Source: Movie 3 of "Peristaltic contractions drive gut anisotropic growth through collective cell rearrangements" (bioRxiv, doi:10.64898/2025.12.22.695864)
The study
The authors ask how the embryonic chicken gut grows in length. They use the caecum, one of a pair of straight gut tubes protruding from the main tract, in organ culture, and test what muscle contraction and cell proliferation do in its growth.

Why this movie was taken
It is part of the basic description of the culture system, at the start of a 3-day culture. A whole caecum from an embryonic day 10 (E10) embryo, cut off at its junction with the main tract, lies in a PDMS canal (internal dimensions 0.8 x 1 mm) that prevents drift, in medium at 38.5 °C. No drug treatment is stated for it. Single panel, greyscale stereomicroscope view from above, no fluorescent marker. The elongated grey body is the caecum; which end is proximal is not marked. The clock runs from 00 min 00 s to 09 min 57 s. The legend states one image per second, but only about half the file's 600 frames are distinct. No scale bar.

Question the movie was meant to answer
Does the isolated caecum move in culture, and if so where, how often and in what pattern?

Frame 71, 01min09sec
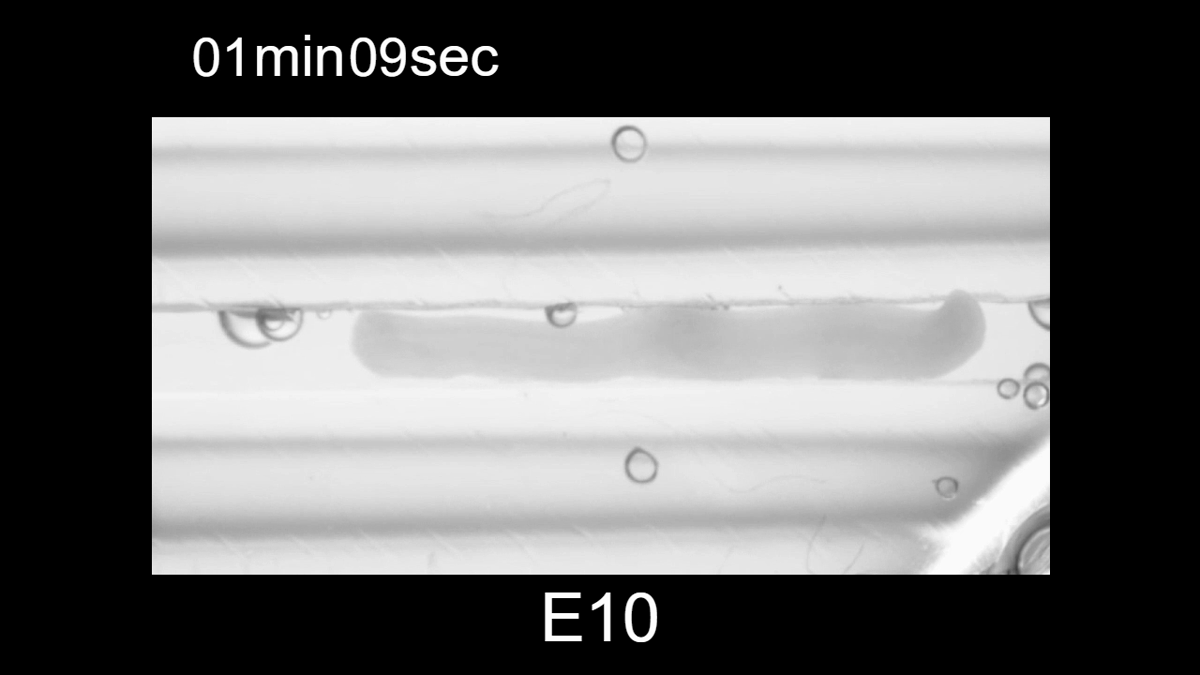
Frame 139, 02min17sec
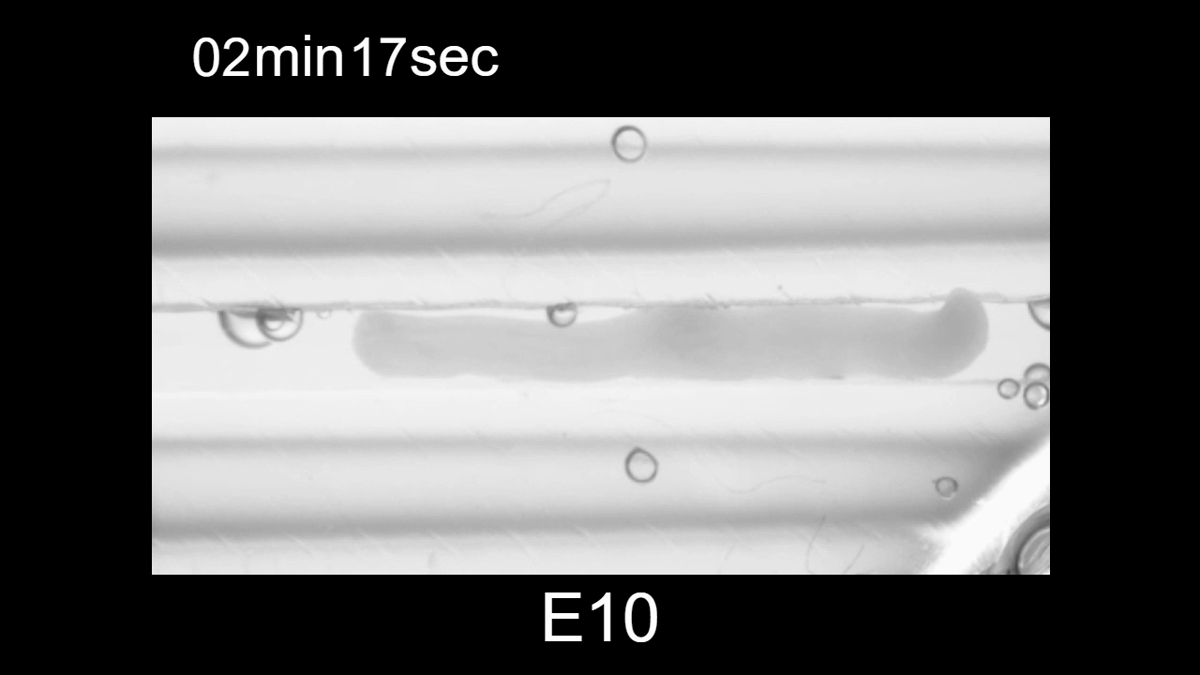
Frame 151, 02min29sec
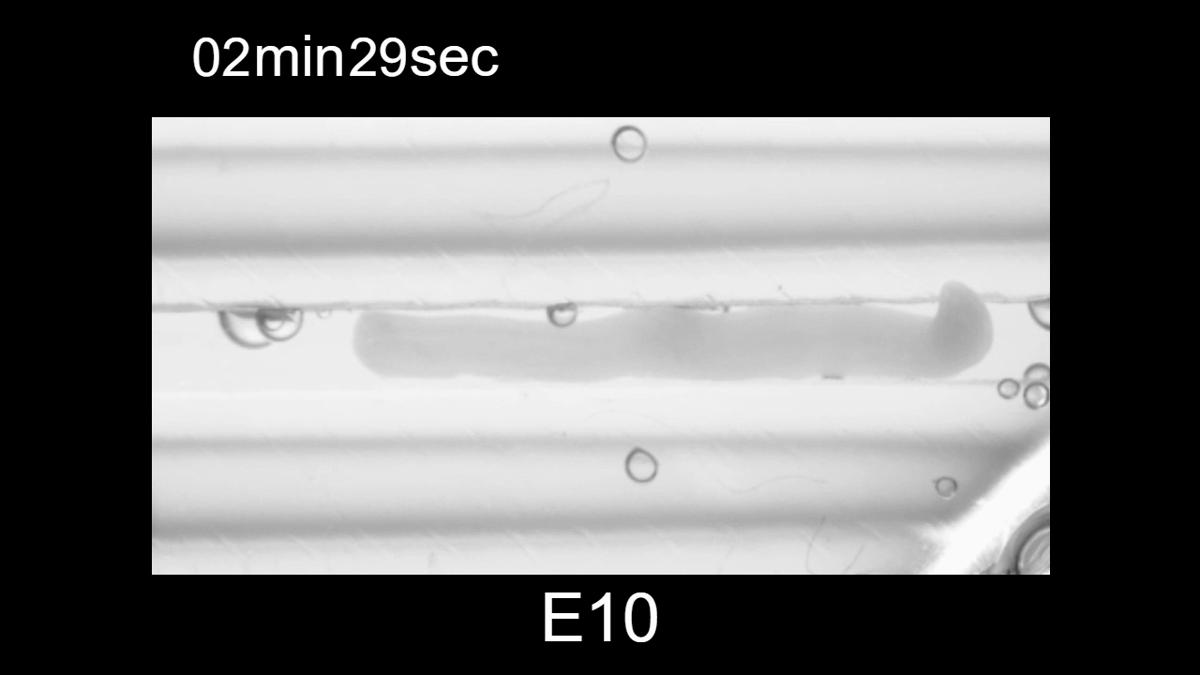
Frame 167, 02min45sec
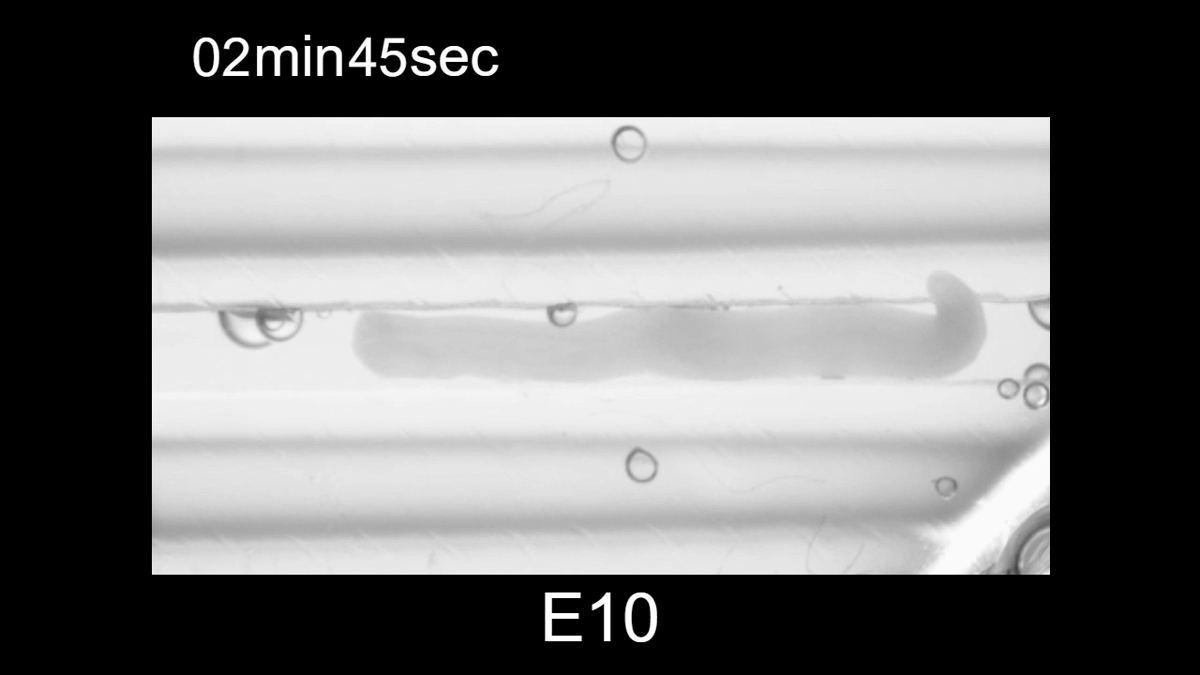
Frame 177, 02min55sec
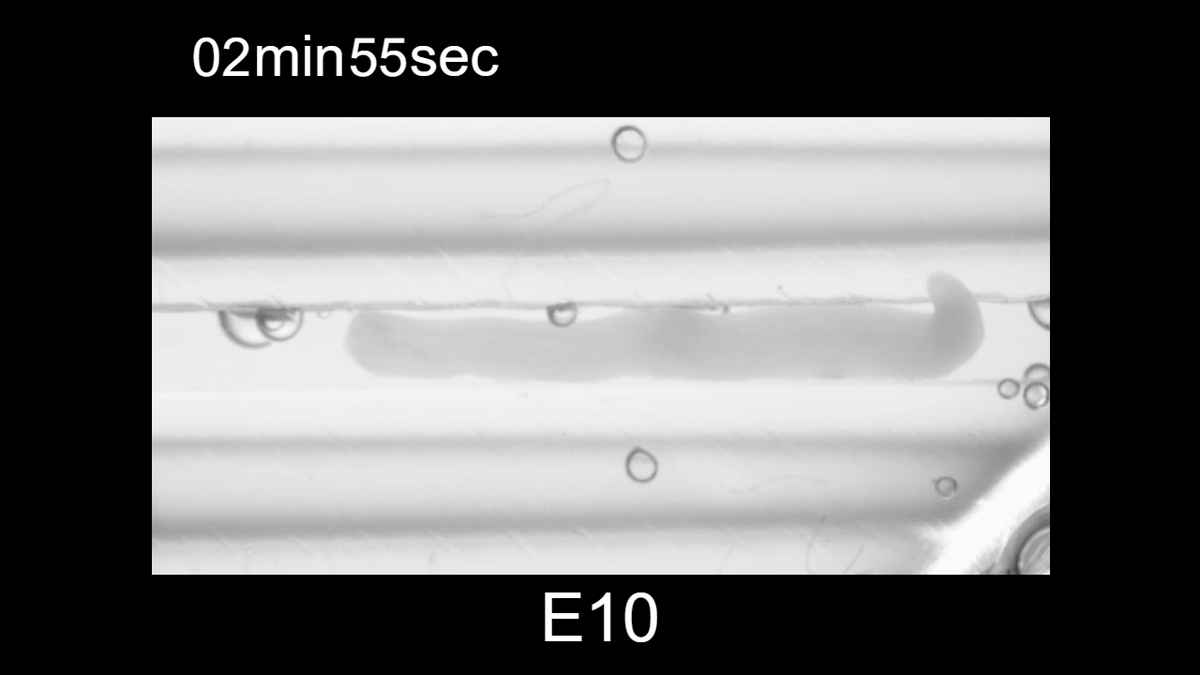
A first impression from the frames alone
Waves slow in the thick half while the thin half keeps its speed, which argues against uniform cooling or fatigue. From the note timings, waves from the uncurled end take about 21, 19, 21, 19, 20, 17, 16 and 20 s to reach the band (starts 00:39 to 07:30), with no slowing. In the thick half, back-running waves fall from about 2% of organ length per second near 02:17 to 1.5% near 03:08 and 1.2% near 05:33. The last tipward contraction moves at only about 0.7%, although it is close to the slower tip, and the thick half then falls silent. The notes offered cooling or fatigue of the whole organ. A global temperature fall should slow both halves, so a regional loss of excitability or coupling, or after-effects of the dense distal bursts, fits better. The landmarks are approximate.

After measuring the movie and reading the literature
Gut waves slow, then stop, in one half
In one isolated embryonic chick caecum, ten successive contraction waves in the thick half nearer the blind tip lost more than half their speed over about five minutes, whichever way they travelled, and that half then fell silent, while nine waves in most of the thin half did not slow; the cause is untested.

What cannot be tested comes first: there is no pacing, temperature log or long recording, so cause and recovery are inferred, and the main result is one specimen.

The caecum is a muscular tube that generates its own travelling constrictions. Here the uncurled thin end is proximal and the curled thick end distal (Fig. 1f). The first reader, working from stills, proposed that waves slow in the thick half but not in the thin half. Kymographs confirm this.

Nine of nine waves crossed the outer thin segment at 15.5-19.3 px/s without slowing. In the thick half, ten waves over one fixed stretch fell from 11-13 px/s in the first 150 s to 4.5 px/s at about 368 s; seven of nine steps were falls. Both directions join the decline, and three measures agree on nine of the ten waves. Three waves crossed both halves: their thick-to-thin speed was 0.79, 0.83 and then 0.41. Contraction signal held until the last two waves, which were somewhat lower. The thick half then went silent, and three of three later proximal waves ended at or before the band. The thin strip beside the band may also slow, but the measures disagree there.

Whole-dish cooling fits poorly, although a gradient or unequal sensitivity is not excluded. Ordinary refractoriness fits poorly: speed ignores the preceding interval, and 71 s of rest restored little. About 40% of the fall came within a burst of three waves, and count fits slightly better than time. This favours an after-effect of activity lasting over a minute, at about 50%; spontaneous regional switching is the main rival.

Other caeca are mixed. Movie 2's lower arm starts fast after four minutes of silence and slows 37% distally over seven waves, but does not stop. Its upper arm's slowing is within error, yet four of four later waves reach less and less far before silence. Movie 4 shows no slowing and no lasting failure at speeds as low as Movie 3's last waves. So slowing is clear in two of four caeca, slowing by half then silence in one.

In Fig. 1 and the text passages examined, the paper counts waves but does not measure their speed; the Fig. 1f kymograph does not match the deposited Movie 3. The nearest published work, PMC11903454, shows waves vanishing distally and suppressing local rhythm over days or under a minute; PMC9465477 assumes constant speed. What remains new is minutes-scale regional slowing within a recording. The observation is sound; the mechanism is open.

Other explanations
1. Regional modulation drifting with time, not caused by the waves (spontaneous on/off episodes, local inhibition): about 30%. For: Movie 2's two arms switch independently in one dish; time fits as well as count there. Against: the abrupt fall during the burst in Movie 3.
2. Local deterioration of the thick tissue (oxygen, dissection) without recovery: about 14%. For: the thick, tipward tissue fails first and Movie 3 ends silent; signal is lower in the last two waves. Against: signal kept through F5; dish under 95% O2; a silent arm wakes in Movie 2.
3. Whole-dish cooling or whole-organ fatigue: about 2%. Against: F5 is normal in the thin half and halved in the thick; 9 of 9 thin-half waves unslowed. A temperature gradient or unequal sensitivity of the halves is not excluded.
4. Mechanical (tip bending on the canal wall, length change, projection): about 3%. Against: 660-830 is straight and relaxed width unchanged. Tissue-frame tracking was not done.
5. Measurement artefact: <1%. Three measures agree, though all used the same hand-placed guides.

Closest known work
NEAREST: PMC11903454 (Kawamura 2025, opened, most of Results and Discussion read): same organ, stage, method. Same: many proximal waves vanish near D3; passing waves suppress a region's rhythm over 3 days and reset it in <1 min. Differs: frequency and origin, not speed; no minutes-scale effect. LEFT AS NEW: within-recording slowing of conduction in one region, seen clearly in 2 of 4 caeca, followed by silence in one of them.
PMC9465477 (Chevalier 2022, opened in full): model with constant speed (about 30 um/s), refractory time 10-60 s, annihilating waves. Speed here falls more than twofold, which that model does not contain.
PMC8874353 (Shikaya 2022, opened in part): caecal waves E8/E12; direction-dependent velocity change after separation; no within-recording trend in passages read.
PMC5319669 (Chevalier 2017, opened by keyword): speed falls from E6 to E9 over days; CoCl2 makes waves fade early.
PMC11458798 (mouse calcium waves, opened by keyword): speed varies with stage; enoxolone and ML-7 slow or abolish waves.
PMC7817771 (abstract only): adult mouse minute-rhythm clusters, nitric-oxide dependent.
Use-dependent slowing before block is textbook excitable-tissue behaviour (established knowledge, not tested here).

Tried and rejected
Short-interval refractoriness as sole cause: no relation of interval to speed (Movie 3 rho -0.08; Movie 2 -0.43, p=0.40). Loss of contraction force as the cause: signal kept through F5, lower only in B6-B7. Whole-dish change: thin half unslowed; the two arms of Movie 2 out of phase. Drift or brightness: too small. Edge measure at 575-650: failed. Collision as the reason back-waves end at the band: they end at 650-660 also with no wave arriving (B1, B2, B5). 'The whole thin half keeps speed': not kept for the strip beside the band. Earlier claims withdrawn: contraction strength wholly preserved; Movie 2 as replication of the full sequence. A check cropped away the organ and was not used. Not done: tissue-frame tracking, blind tracing, Movie 5.

